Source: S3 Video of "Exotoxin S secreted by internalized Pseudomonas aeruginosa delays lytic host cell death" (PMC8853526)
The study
The authors infect cultured human epithelial cells with P. aeruginosa, kill the bacteria outside the cells with an antibiotic, and film bacteria and host cells to test what toxins secreted by the type III secretion system (T3SS) do.

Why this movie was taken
To look at early events at finer time resolution than the paper's hourly movies. Human corneal epithelial cells (hTCEpi) were infected with wild-type PAO1 (top row, four fields) or PAO1ΔexoSTY, a mutant lacking the toxins ExoS, ExoT and ExoY but keeping the secretion machinery (bottom row, four fields). Amikacin, which does not cross intact host membranes, was added at 2 h 45 min. Green: GFP reporter in bacteria expressing the T3SS. Blue: Hoechst, all nuclei. Red: propidium iodide in the medium, which enters cells whose membrane is permeabilized (read as cell death). Grey: apparently transmitted light (DIC). One image every 5 min, 3 to 6 h post-infection. No scale bar is given.

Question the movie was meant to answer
What do the bacteria and the host cells do during this period, and does it differ between the two strains?

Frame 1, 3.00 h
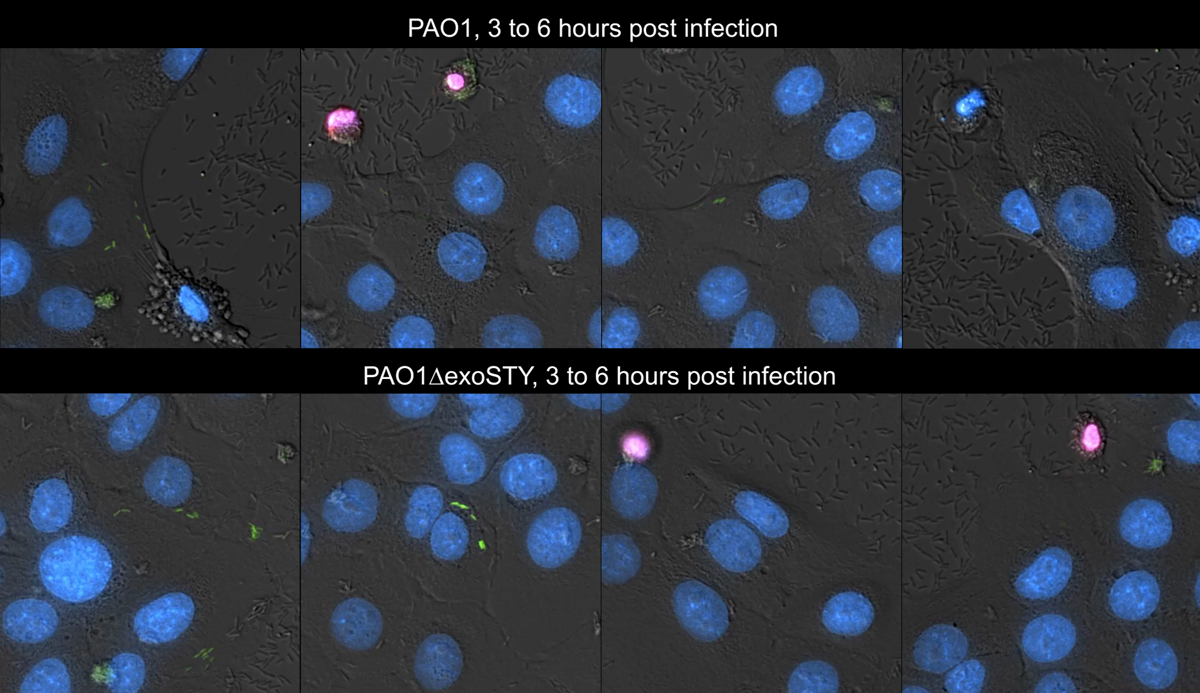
Corneal epithelial cells form a patchy sheet here, and P. aeruginosa lies both against the cells and in the gaps between them. From other work, contact with a host or low calcium switches on the T3SS, a needle that injects toxins into the host, typically in only a fraction of bacteria. ExoS and ExoT disrupt Rho-family GTPases and ADP-ribosylate host proteins, while ExoY makes cyclic nucleotides. The mutant keeps the needle but lacks these toxins, so the comparison separates toxin effects from those of the machinery and of invasion itself. An intact host membrane shelters internal bacteria from amikacin; once it leaks, both propidium and the drug can enter.

Fifteen minutes after amikacin, most host cells in both rows remain spread, with smooth nuclei that exclude propidium. GFP marks only a few rods and clumps within the cell-covered areas of both strains, whereas the many rods in the gaps are dark: T3SS-off, and probably being killed, though a still cannot show viability. The GFP-positive rods are probably intracellular, but some could lie on a cell surface. Propidium-positive cells already occur in both rows. One PAO1-exposed cell is blebbing heavily around a compact nucleus yet still excludes propidium, so it is stressed or dying before its membrane has become permeable.

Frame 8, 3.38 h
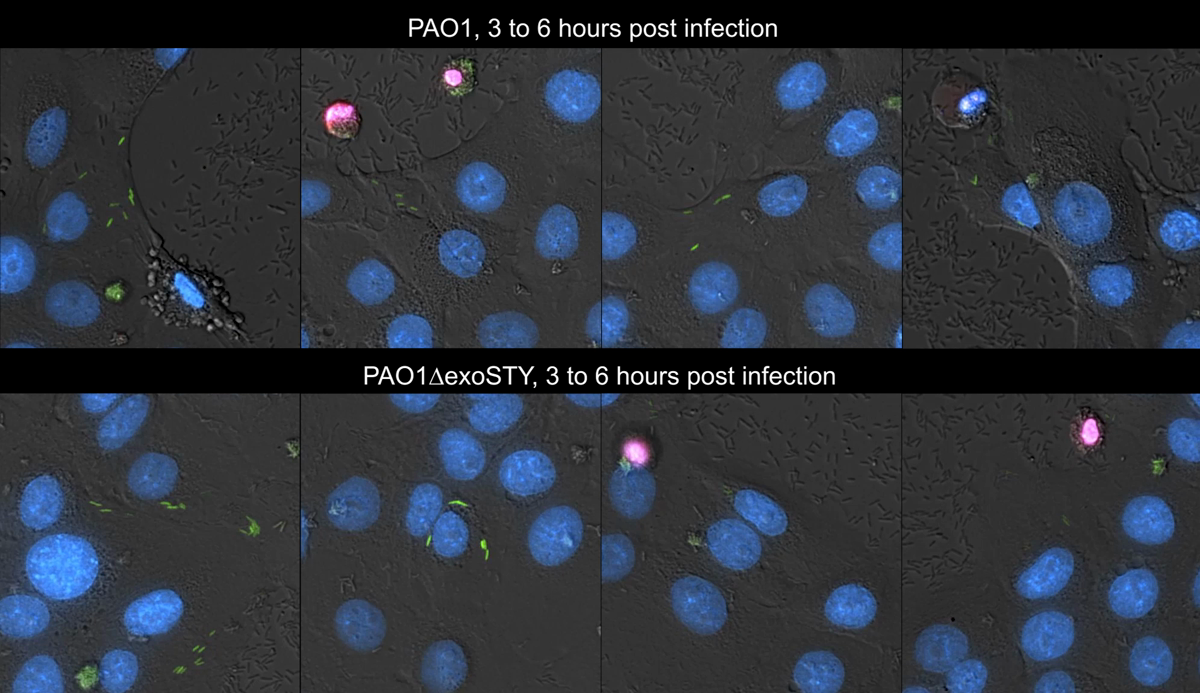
T3SS-expressing bacteria are becoming more active within the cell-covered areas in both strains, while the rods in the open gaps stay dark and show no clear increase. In one mutant field, two rods joined end to end fold into a V and then lie as two parallel rods, as expected of division. In the most heavily occupied PAO1 cell, about seven rods at 3.00 h are still only seven or eight, but each glows brighter, so the early gain there is mostly reporter output. In two other PAO1 fields, one to three faint rods become about four, by division, switch-on or both. This activity despite amikacin strengthens the case that these rods are intracellular.

Since the mutant also divides, the three toxins are not needed for this early growth. PAO1 rods mostly change places from one image to the next, whereas most mutant rods stay put, often side by side, perhaps because toxins affect confinement, but the numbers are small.

Most host cells remain intact. The blebbing cell still excludes propidium, while another rounded PAO1-exposed cell steadily gains propidium in its nucleus, so its membrane is leaking.

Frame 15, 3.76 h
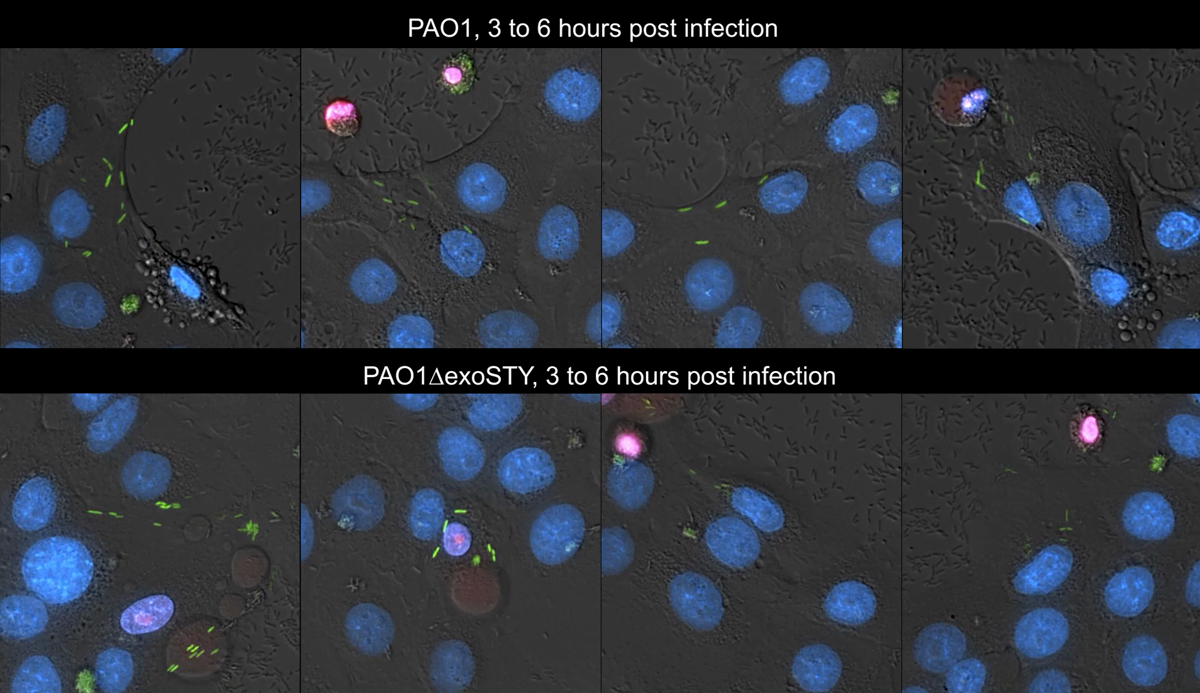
Two mutant-infected cells have abruptly lost membrane integrity, as has a third at the edge of another field, which was leaking by about 3.55 h. In the first two, the nucleus shrinks first or as dye enters, losing about a quarter of its area in one cell and over a third in the other since 3.38 h. Large, smooth balloons swell from both cells while still unstained at 3.55 h and then fill with faint propidium. GFP-positive rods lie beside or beneath the balloons in all three cells. Blister-like swelling followed by dye entry looks like lytic, pyroptosis-like death. In other work on these corneal cells, rapid lysis by this kind of effector-less mutant depends partly on caspase-4, a sensor of cytosolic LPS (PMC10597407); that it acts here is a guess. The breach should also admit amikacin, though lingering GFP does not prove the rods survive.

The PAO1-exposed cells mostly respond differently. A second cell retracts, sprouts many small blebs and shrinks its nucleus by about a quarter, yet excludes propidium, as the first blebbing cell still does, so neither blebbing nor nuclear shrinkage need lead quickly to leakage. The rounded cell noted earlier keeps accumulating propidium. PAO1 rods keep increasing inside spread, intact cells. The toxins may therefore delay lysis and preserve this niche, though few cells are sampled.

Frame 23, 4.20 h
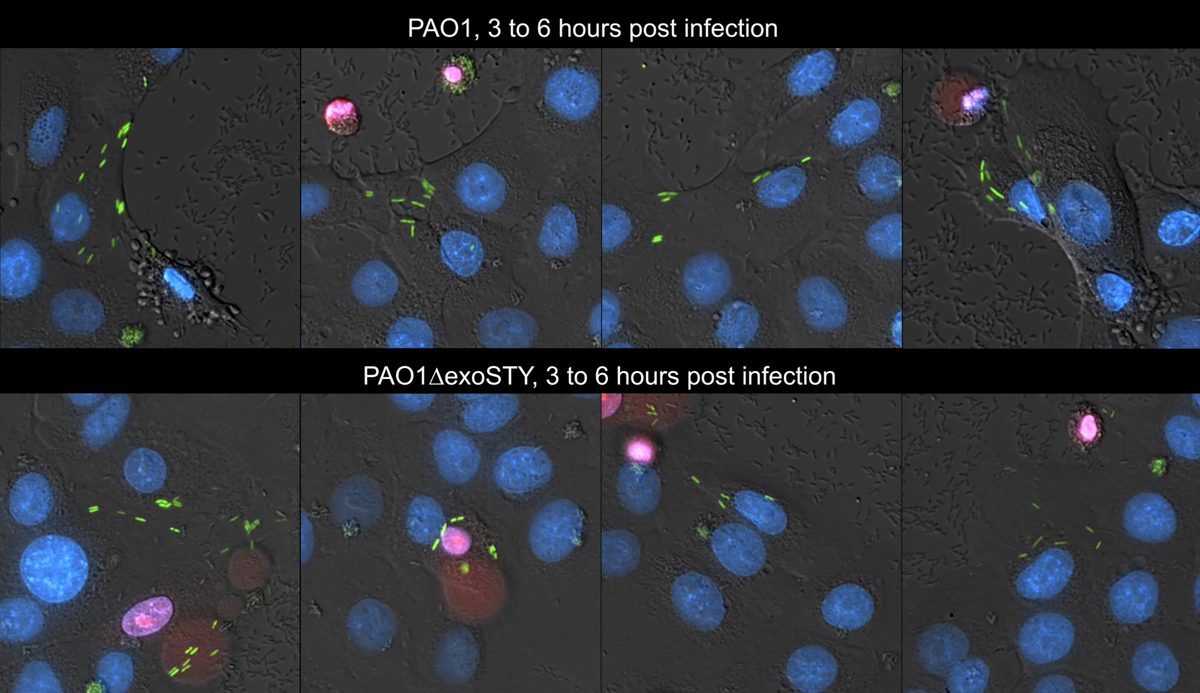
Bacterial growth has stalled in the lysed mutant-infected cells. The GFP-positive rods around the shrunken nucleus, and those under the other cell's balloon, keep nearly the same number and, by about 4.0 h, the same positions, while propidium builds up in both nuclei and the balloon beside the shrunken one swells further. The arrest trails dye entry by roughly 15 to 25 minutes, as expected if amikacin followed the dye in and acted slowly. The cause is not settled: in other work, amikacin soon made bacteria with this type of reporter lose their GFP (PMC5930308), yet these rods still glow, and rods beside propidium-negative nuclei in one lysing field also stop increasing from about 3.95 h. Collapse of the host's supplies is an alternative.

Elsewhere both strains keep expanding. Mutant rods beside propidium-negative nuclei in the other two fields go from a few faint ones to about five to seven, through division, reporter switch-on or both. PAO1 rods also multiply and spread along cell margins. Both strains change places between images, most clearly beside one mutant-infected nucleus, so the toxins are not needed for movement. Other work attributes such slow spread in the cytoplasm to pilus-driven twitching rather than swimming (PMC6703432), though host-cell flow could contribute here.

No further PAO1-exposed cell becomes propidium-positive. Both blebbing cells still exclude the dye, and the second still carries many blebs, but its nucleus has stopped shrinking, so its membrane is still sealed after half an hour of blebbing.

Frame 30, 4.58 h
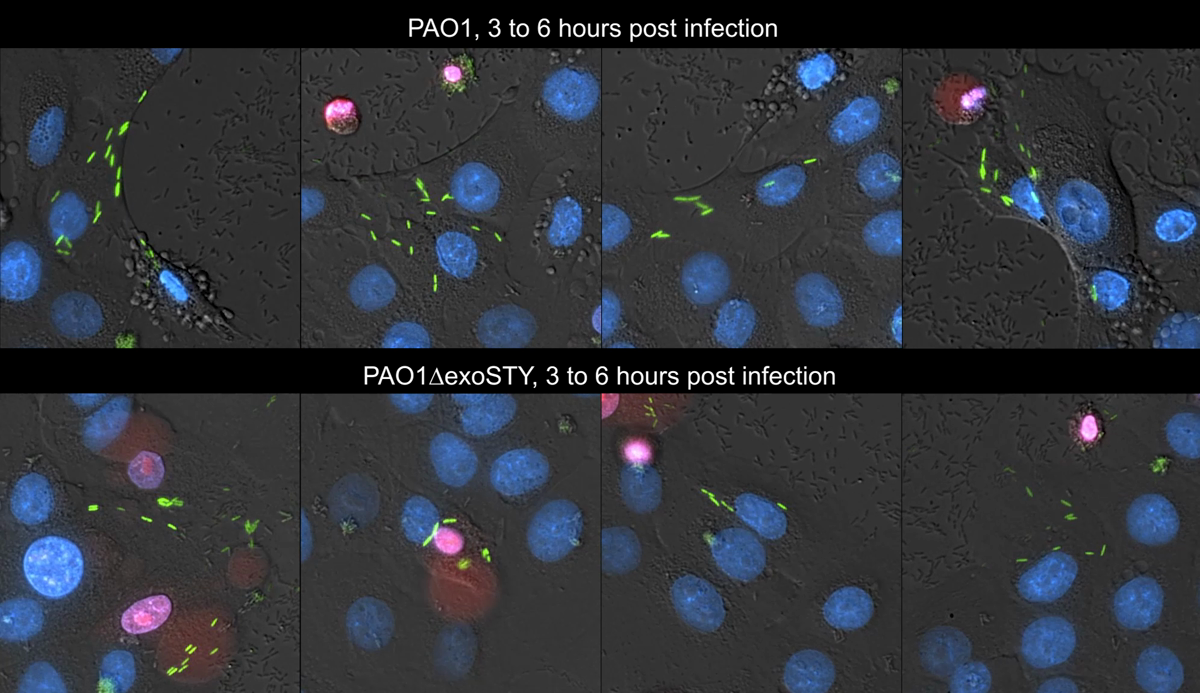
Toxin-exposed and toxin-free cells are separating further, though not absolutely: PAO1-exposed cells usually bleb with sealed membranes, whereas mutant-infected cells burst. Two more PAO1-exposed cells, in separate fields, bleb from about 4.31 h while their nuclei become smaller or wrinkled, yet exclude propidium. A third PAO1-exposed cell, at a field edge, instead behaves like the lysing mutant-infected cells: round balloons surround its shrunken nucleus by 4.36 h, and propidium enters that nucleus from about 4.47 h. No clear GFP-positive rods lie inside these three cells, so toxin injected from outside before amikacin, or bacteria not resolved here, may be responsible. ExoS is a plausible cause of the blebbing, since it disrupts the cortical actin and can drive blebbing; no mutant-infected cell has yet blebbed this way.

A further mutant-infected cell lyses: its nucleus shrinks as propidium appears by 4.31 h, and a balloon swells by 4.42 h. Nearby rods had already stopped increasing before this leak, so they do not separately test amikacin entry. A large neighbouring nucleus has lost about a sixth of its area since 4.20 h and now takes up its first faint propidium, with stained haze beside it.

PAO1 rods in one intact area rise from about nine to fourteen and disperse around nuclei. Mutant rods beside intact nuclei also keep changing places and increasing.

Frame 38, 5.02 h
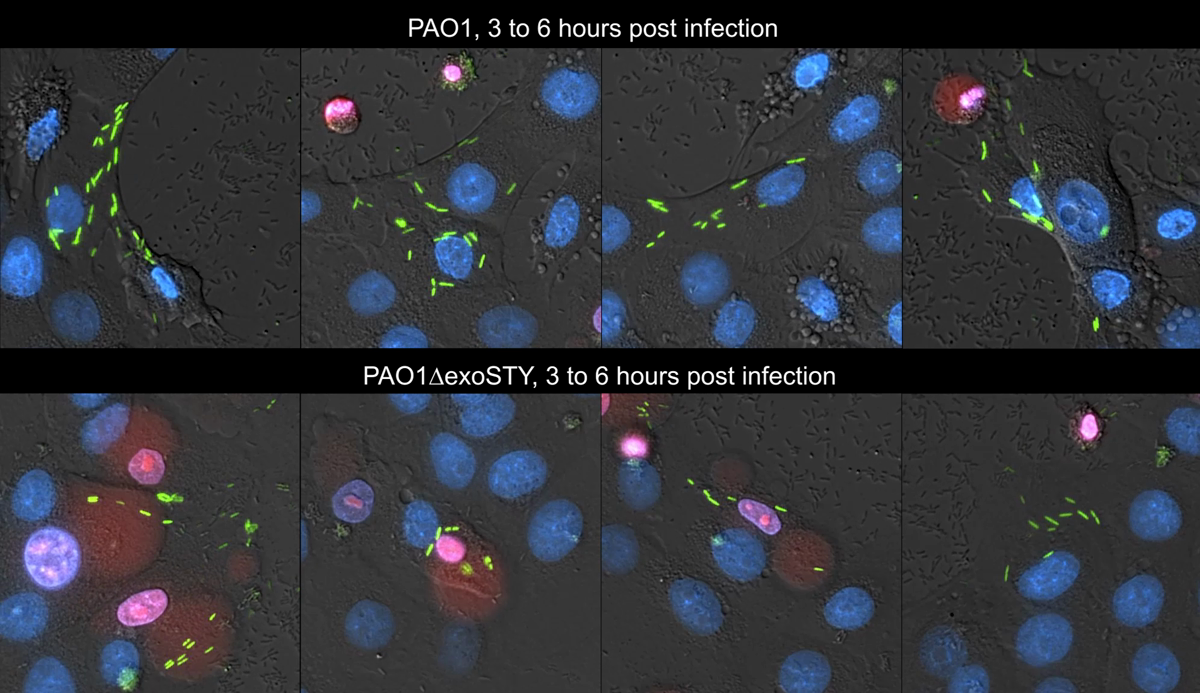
Lysis accelerates among mutant-infected cells: three nuclei take up propidium clearly. The large neighbour, faintly leaking at the last note, fills steadily as a large balloon swells beside it. The cell whose rods were still moving follows: its nucleus keeps its size until 4.75 h, then by 4.85 h has shrunk by about a fifth while balloons swell and dye enters. Its rods still rearrange at 4.91 and 5.02 h, so bacterial movement outlasts the first leak and amikacin, if it enters, does not act at once. A third cell leaks by about 4.91 h with no clear GFP-positive rods inside, so T3SS-off bacteria or a signal from its lysed neighbour may be responsible. Propidium first concentrates in nucleolus-like spots, probably by binding RNA there.

Two more PAO1-exposed cells instead bleb around crumpled, propidium-negative nuclei. Older blebs flatten into thin sheets in one cell and thin out around a partly re-expanded nucleus in another, supporting partly reversible cortical disruption. Protection is not absolute: the edge nucleus that began leaking near 4.5 h is now clearly propidium-positive.

PAO1 rods reach about 25 in one area and keep rearranging. Mutant rods in the remaining intact field also move and increase, so bacterial activity still follows the state of the host cell, with a delay, better than it follows strain.

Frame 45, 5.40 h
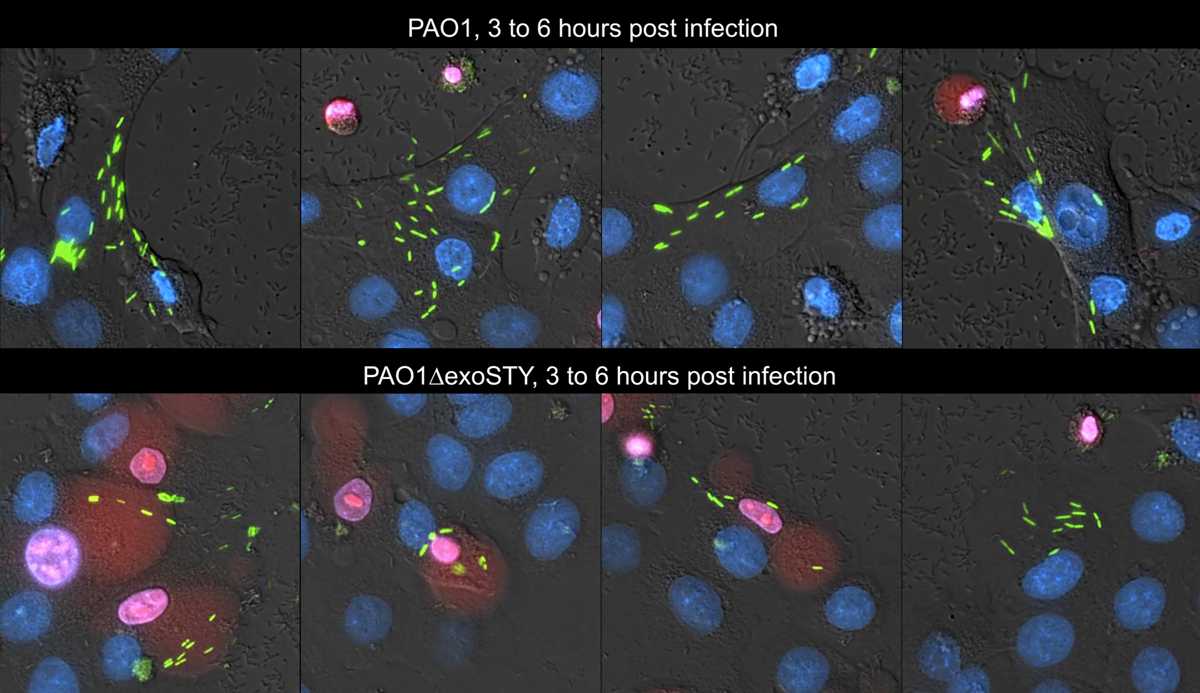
PAO1 keeps expanding inside host cells whose membranes still hold. Beside one nucleus, rods go from a handful to a dense clump, with most of the gain by 5.18 h. GFP signal beside the nucleus rises by about two-thirds between 5.02 and 5.40 h while the whole occupied area gains only about a tenth, so rods are gathering there more than dividing; whether the pocket is cytoplasm or a vacuole is unresolved. In another field, dispersed rods increase from about 25 to more than 30 around two nuclei. Rods also lie around the nucleus of a retracted, blebbing cell that excludes propidium, so strong cortical disruption need not stop bacterial spread.

Blebbing is not confined to toxin-exposed cells. From 5.18 h one mutant-infected cell at a field edge sprouts small blebs, retracts and crumples its nucleus, all without dye entry, so ExoS, ExoT and ExoY are not required for this response. Conversely, an unstained balloon swells near a nucleus at the edge of one PAO1 field by 5.40 h, resembling the start of lysis.

No further mutant-infected nucleus within the fields clearly becomes permeable, though stained balloons enlarge at several field edges. The rods of the cell that leaked at 4.85 h settle by about 5.3 h, some 25 minutes after dye entry, which fits delayed amikacin action. Mutant rods in the intact field increase slightly, but they too move much less by 5.29 h, so slowing does not require visible leakage.

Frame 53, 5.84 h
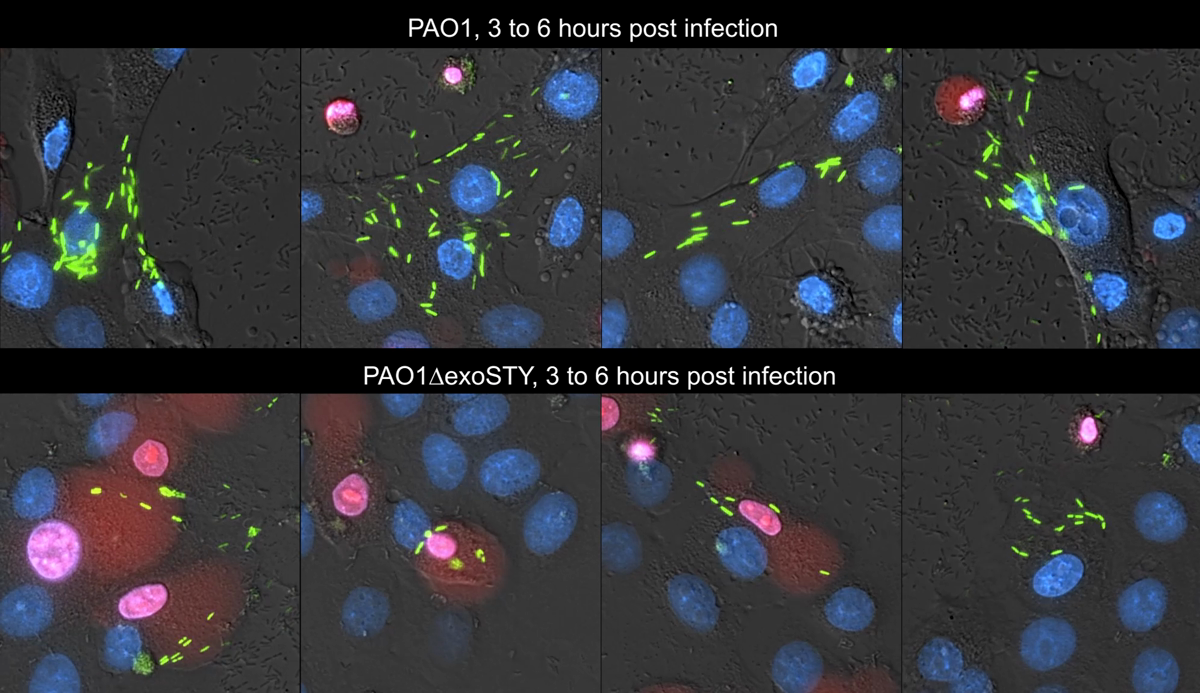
PAO1 is breaking out of its dense cluster and occupying more of the host cell. The clump beside one nucleus loosens from about 5.67 h, and by 5.84 h many separate rods ring that nucleus, which still excludes propidium. Division adds rods, but the rearrangement points to motility. The pocket was therefore not permanently sealed; escape from a vacuole or dispersal of a cytoplasmic microcolony could both explain this. In the other PAO1 fields, rods increase and redistribute along margins and around nuclei. One blebbing cell smooths and elongates, again suggesting recoverable cortical disruption.

PAO1-exposed cells are not wholly protected from lysis. In one field, a bulge near a nucleus gains propidium by 5.67 h although that nucleus stays negative; the balloon that was unstained at 5.40 h fills with dye, and the nucleus beside it at the field edge becomes faintly positive from 5.73 h. A stained cell also appears at the edge of another PAO1 field by 5.56 h. No GFP-positive rods are clear in any of them.

Among mutant-infected cells, stained balloons grow at the field edges, and rods in lysed cells stay put. In the last infected, propidium-negative mutant cell, a few rods still divide but the total hardly rises, while PAO1 signal increases by about half or more in three of its four fields. By 5.84 h that mutant cell's nucleus has shrunk by about an eighth and brightened, probably the start of its death.

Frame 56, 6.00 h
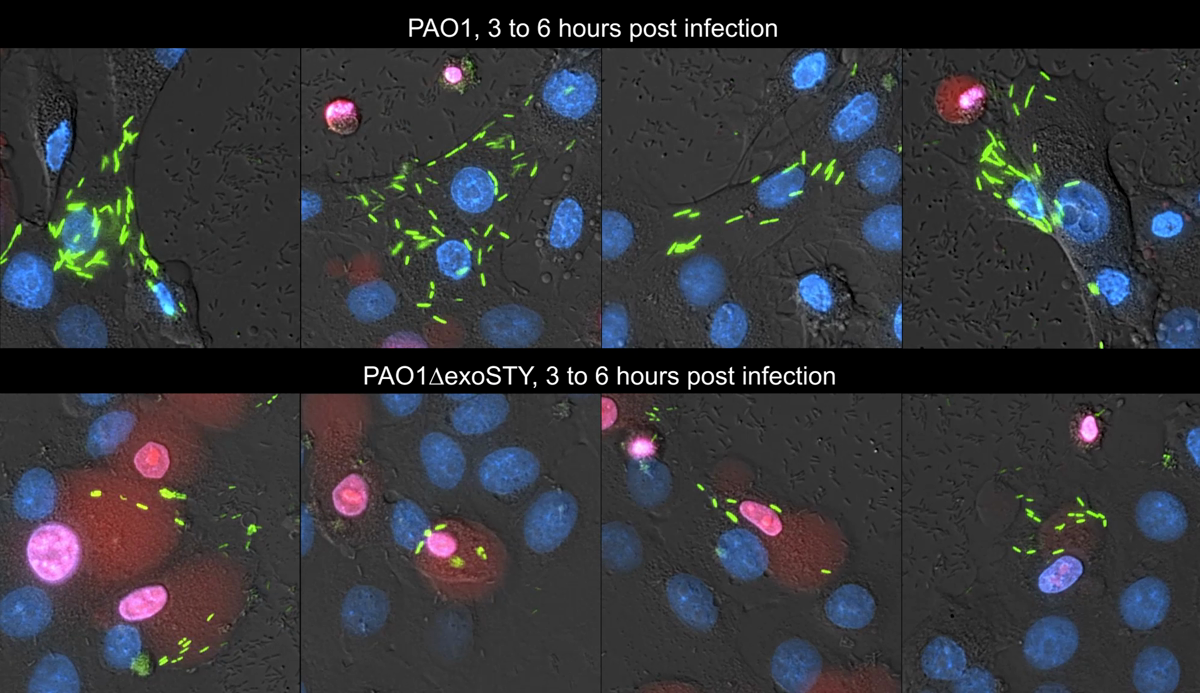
The last clearly infected mutant cell that was still intact now loses its membrane barrier. Its nucleus, already smaller at 5.84 h, has lost about 30% of its area by 5.95 h, when the first propidium enters and an unstained balloon stands out. By 6.00 h the nucleus is clearly stained, and a faintly stained balloon lies among the rods. The same shrinkage just before or during dye entry occurred in the earlier lysing mutant-infected cells, suggesting a death programme under way before full rupture. Shrinkage alone is not commitment, however, because several blebbing PAO1-exposed nuclei shrink as much and stay dye-free. The rods barely shift between the last two images, but they had already slowed before the leak, so this cell does not test whether amikacin stops them.

PAO1 still occupies cells whose nuclei exclude propidium. Rods continue to spread from the former cluster, rearrange along the cell margin and reach farther around the blebbing cell's nucleus. The PAO1-exposed nucleus at a field edge stains more strongly, so protection is incomplete. Overall, both strains can grow inside cells, but the toxins probably prolong the niche by delaying lysis; these eight fields cannot show which toxin does so.

